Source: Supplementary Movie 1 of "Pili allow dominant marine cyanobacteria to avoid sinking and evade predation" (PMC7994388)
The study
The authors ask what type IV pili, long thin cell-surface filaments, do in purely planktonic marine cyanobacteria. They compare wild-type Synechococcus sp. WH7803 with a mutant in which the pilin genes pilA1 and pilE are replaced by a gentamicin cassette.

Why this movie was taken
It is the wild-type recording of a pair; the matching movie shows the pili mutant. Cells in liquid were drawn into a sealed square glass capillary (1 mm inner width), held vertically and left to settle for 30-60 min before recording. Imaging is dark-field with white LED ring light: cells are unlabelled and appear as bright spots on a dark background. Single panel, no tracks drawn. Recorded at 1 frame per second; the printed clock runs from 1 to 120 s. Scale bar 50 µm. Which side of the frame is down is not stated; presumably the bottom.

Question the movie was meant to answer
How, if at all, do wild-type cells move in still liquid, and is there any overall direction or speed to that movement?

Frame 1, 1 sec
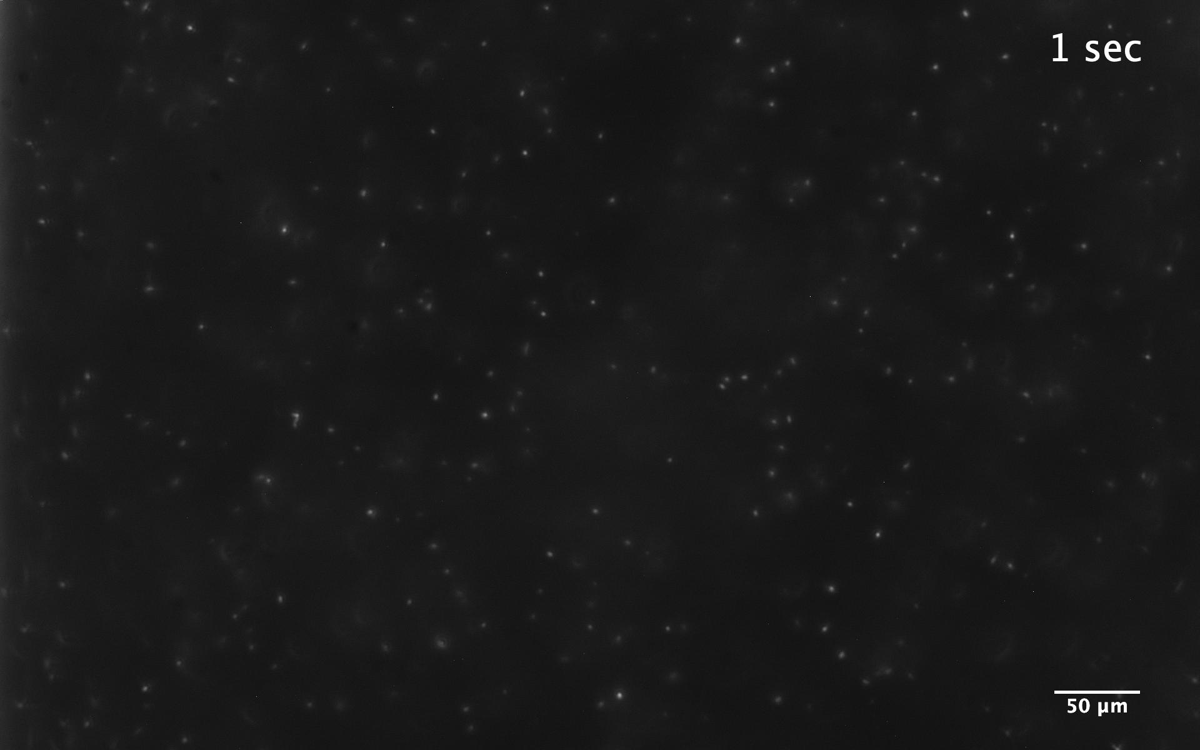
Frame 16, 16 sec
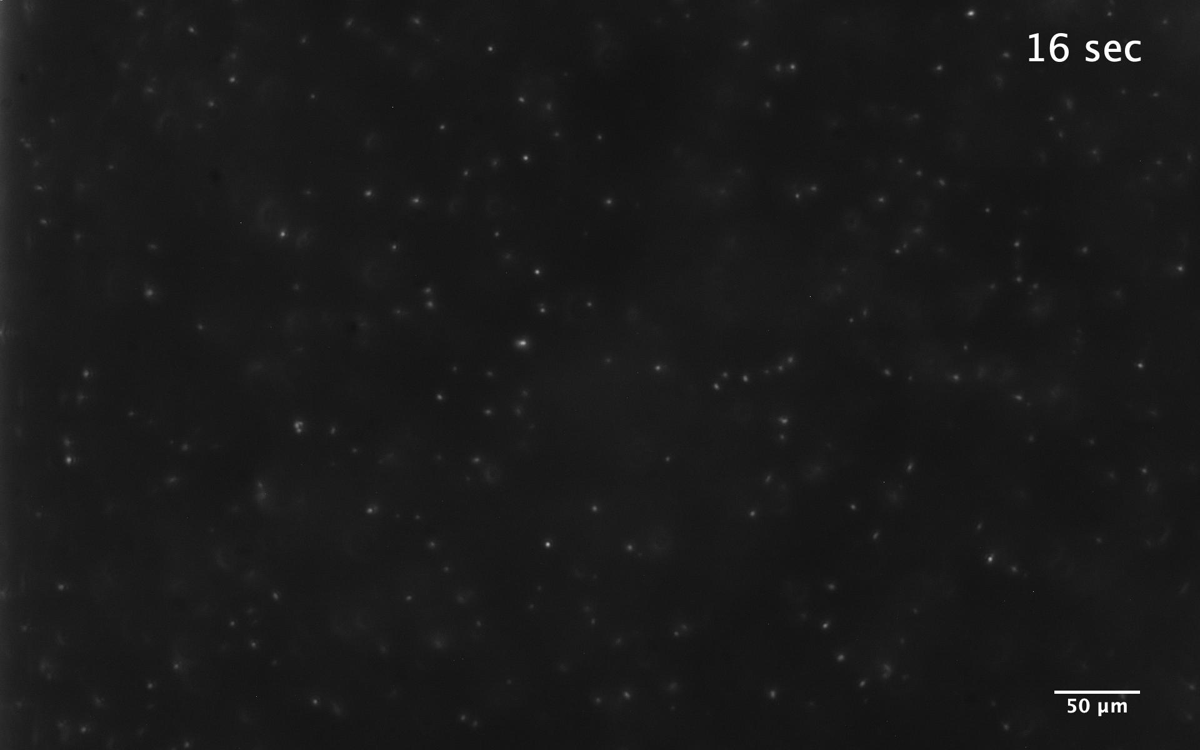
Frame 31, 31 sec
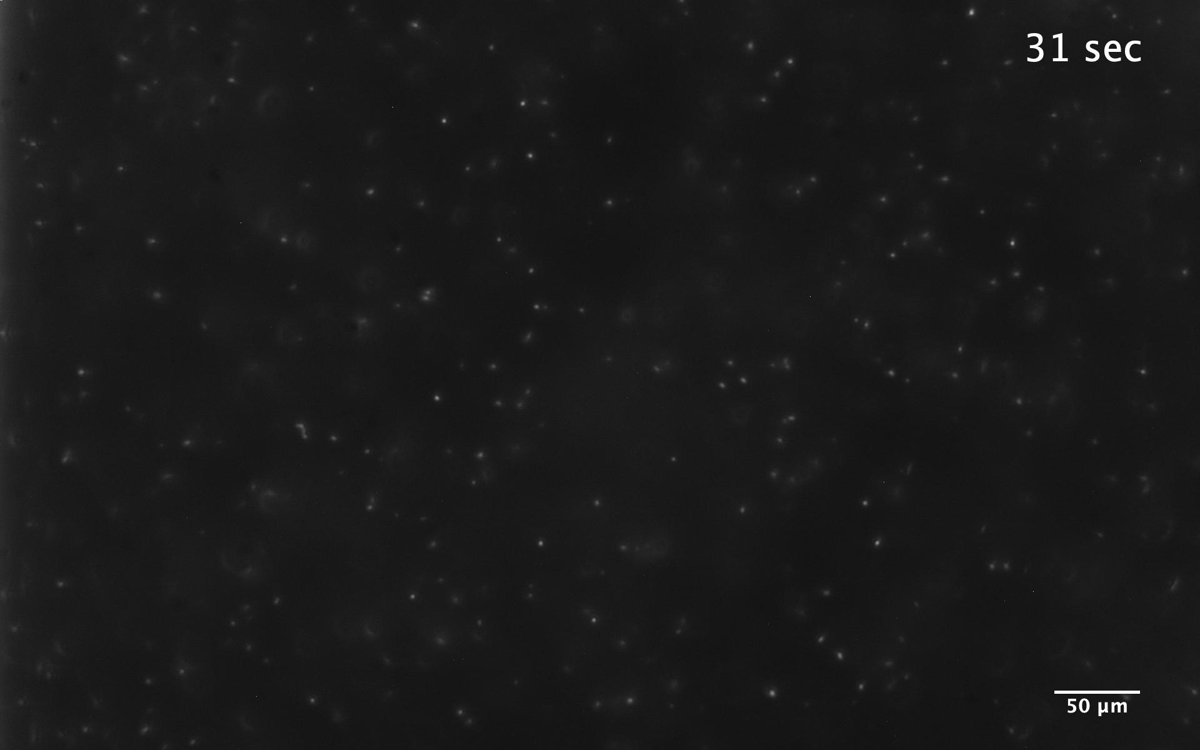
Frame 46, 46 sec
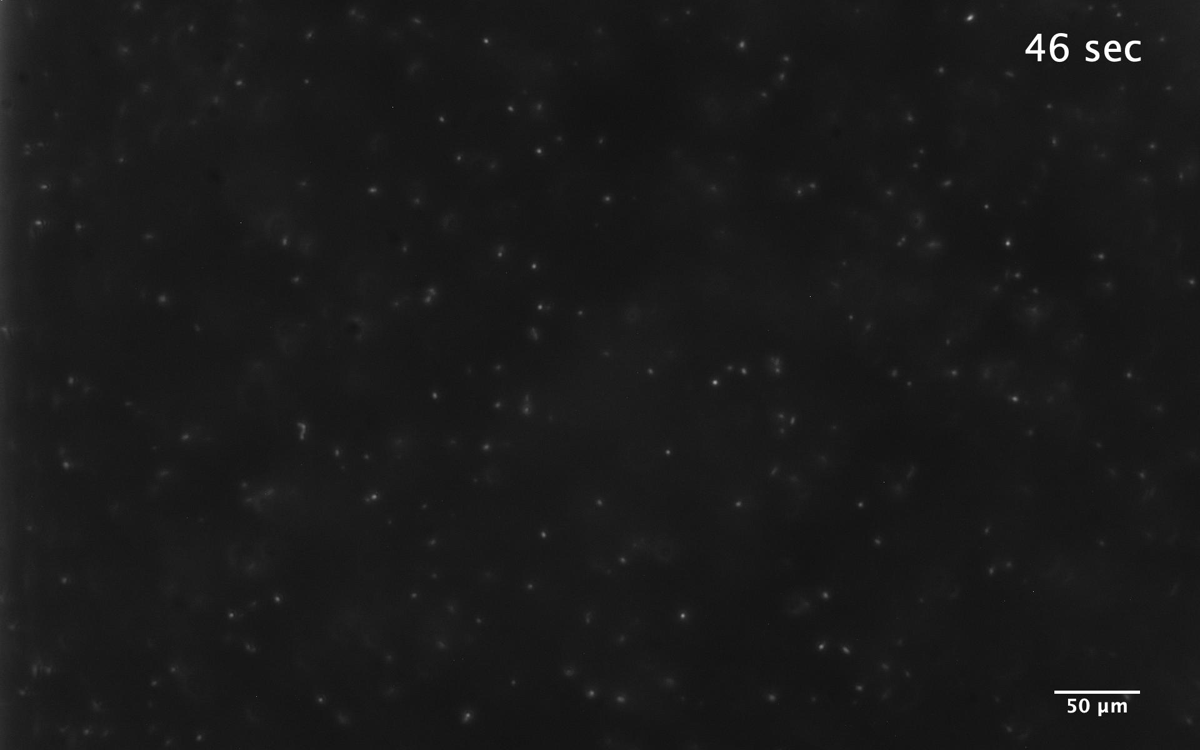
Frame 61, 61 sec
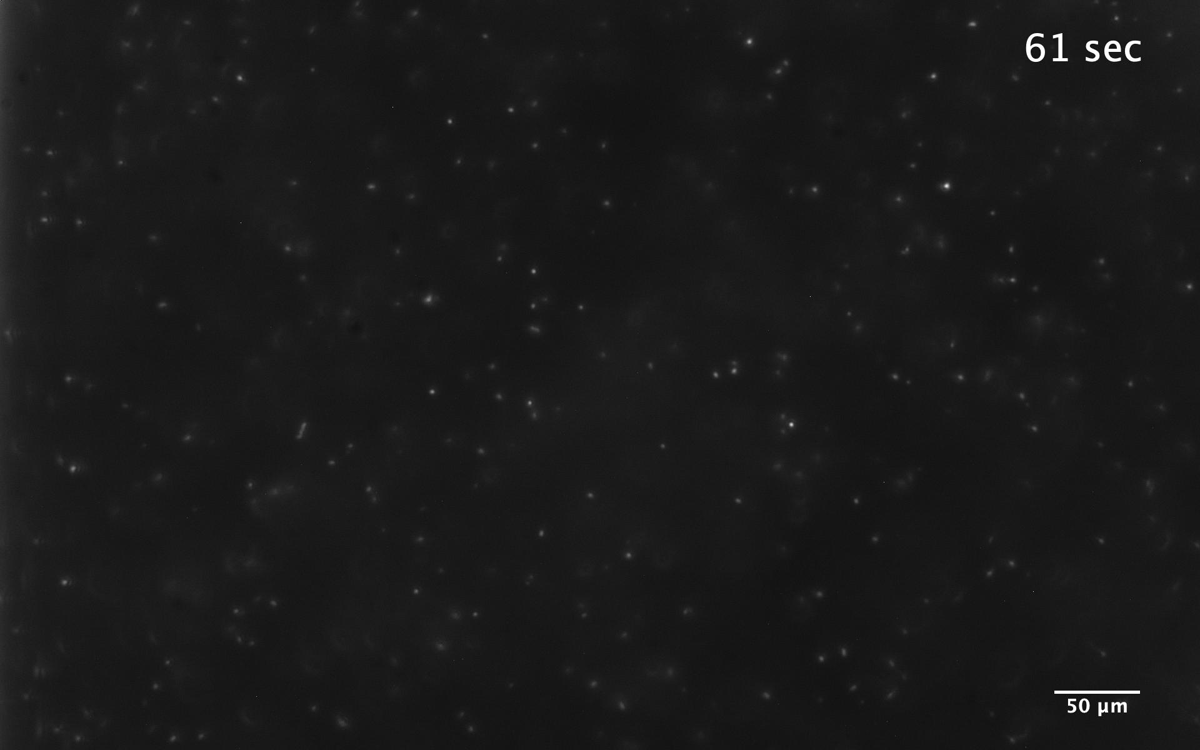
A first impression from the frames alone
Wild-type cells diffuse too freely for pilus drag alone to explain their lack of sinking. The notes measure wild-type sideways diffusion at about 0.24 µm² per second, near 60% of a bare 1 µm sphere. By the Stokes-Einstein relation, passive drag slows diffusion and sinking by the same factor, so total drag is at most about 1.7 times that of a bare sphere, and some of that comes from elongated cells. The notes put shared vertical speed below about 0.05 µm per second here and near 0.27 µm per second in the mutant, a gap of at least fivefold. If that gap is cell sinking, simple extra drag cannot produce it. Other options are a difference in cell density or size, a weak pilus or mucus mesh that yields to jitter but holds against slow settling, or liquid flow adding to the mutant's speed. This is inference from measurements in the notes, and mutant diffusion is not reported.

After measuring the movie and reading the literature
Pilus drag does not explain this sinking gap
In one recording per strain, wild-type cyanobacteria jiggle in water at least as freely as mutants lacking hair-like pili, so extra drag cannot explain their different vertical drift, part of which looks like moving liquid.

Limits first. There is one recording per strain, no tracer beads, no density measurement, and no proof that cells kept their pili after suction into the capillary.

The paper says long pili keep marine Synechococcus suspended by raising viscous drag. Drag slows thermal jitter by the same factor as sinking, so the movies contain a test the authors did not report. I tracked both strains with one pipeline that recovers known diffusion and drift in synthetic movies. Wild-type cells diffuse sideways at about 0.24 µm²/s without confinement. The mutant is not faster. Among round spots of overlapping brightness (166 wild type, 73 mutant), mutant diffusion is 0.88 [0.82-0.96] of wild type after size adjustment; drag alone needs a ratio of five to explain a fivefold gap. None of 140 long round wild-type tracks is slowed fivefold. Wild-type spots also drift slightly upward (157 of 247), whereas 130 of 132 mutant spots go down; drag cannot reverse a direction. So drag is not the explanation of this movie pair. That is a measurement plus a standard physical relation.

What replaces it is less certain. Brighter particles move down relative to dim ones with similar slopes in both strains, and the strain offset of 0.28 µm/s hardly depends on brightness. The offset changes across the field: 0.34 in the middle, 0.17-0.18 at both sides. Wild-type cells rise most and mutants fall most mid-field, and neighbouring wild-type cells share velocity. A cell property alone should not do this; different liquid flow in the two capillaries would.

Several results go against flow being everything. The edge offset does not vanish, and the far wall is out of view. Dependence on elongation differs between strains, as does a cruder size coefficient. Mutant neighbours show no significant shared velocity. The authors say uplift recurred in almost all replicates. In stratified columns, where convection should be weak, mutants descended about a centimetre in two days while about half the wild type stayed on top (Fig. S6). A real sinking difference, for example in density, may therefore coexist with flow; I have withdrawn the claim that both strains sink equally.

The paper reports mean speeds of 8.4 mm/day down and 0.8 up; this mutant movie gives 21.8. Reviewers asked for biophysics and received a theoretical bound. A review repeats the drag claim. Convection in settling columns is known for diatoms. New here is the mobility comparison. Beads in both capillaries, pili checked after loading, and buoyant densities would decide the rest.

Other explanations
1. Pilus drag alone: predicts D ratio of at least 5; found 0.88-0.90. Likelihood 0.03. A small drag rise (under about 20%) hidden by size mismatch is not excluded.
2. Lower buoyant density or other cell property in wild type: leaves D unchanged, so compatible with A; could supply the 0.17-0.18 edge residual and Fig. S6. Against it as sole cause: offset varies across the field and is nearly size-independent; dim wild-type spots rise fastest. Likelihood as main cause 0.25; as contributor 0.5.
3. Mesh that holds against settling but yields to jitter: predicts confinement; MSD exponent 0.986±0.016. Likelihood 0.03; a mesh carried with the liquid is not excluded.
4. Mutant chains: elongated spots fall faster (0.36 µm/s, n=36), but 17 compact round spots also fall at 0.25. Contributor only.
5. Active upward motion of wild type (raised by a reviewer and conceded as possible): does not by itself give the field profile or neighbour correlation. Likelihood 0.07.
6. Pili sheared off during loading: would explain equal D, and would mean the movies do not test piliated cells; A still holds for the movies. Likelihood 0.25 as a side condition; not testable here.

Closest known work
Nearest: PMC7994388 (opened, source), same cells and movies; concludes drag. New here: diffusion measured in both strains, which contradicts drag as the explanation, and the position-dependent offset.
PMC10846949 (opened passages): convection in diatom settling columns is comparable to sinking speeds. Same kind of flow problem; different vessel, organism and no mutant or mobility test.
PMC12288463 (opened passages): 2025 review repeats the drag claim; no test.
PMC6700329 (abstract only): picocyanobacterial aggregation and sinking; no pili mobility.
Nine searches found no mobility test of pilus drag; a paper outside the open collection could exist.

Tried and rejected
Rejected: tracking bias; near-immobile spots (5 and 11 removed); scale or frame errors; larger mutant particles hiding higher D (adjusted for brightness, elongation, focus); confinement of wild type; unsteady drift (20 s blocks).
Withdrawn from my first version: that wild-type cells sink as fast as mutants relative to their liquid. Edge residual and Fig. S6 speak against it. Extrapolation to zero particle size is not relied on.

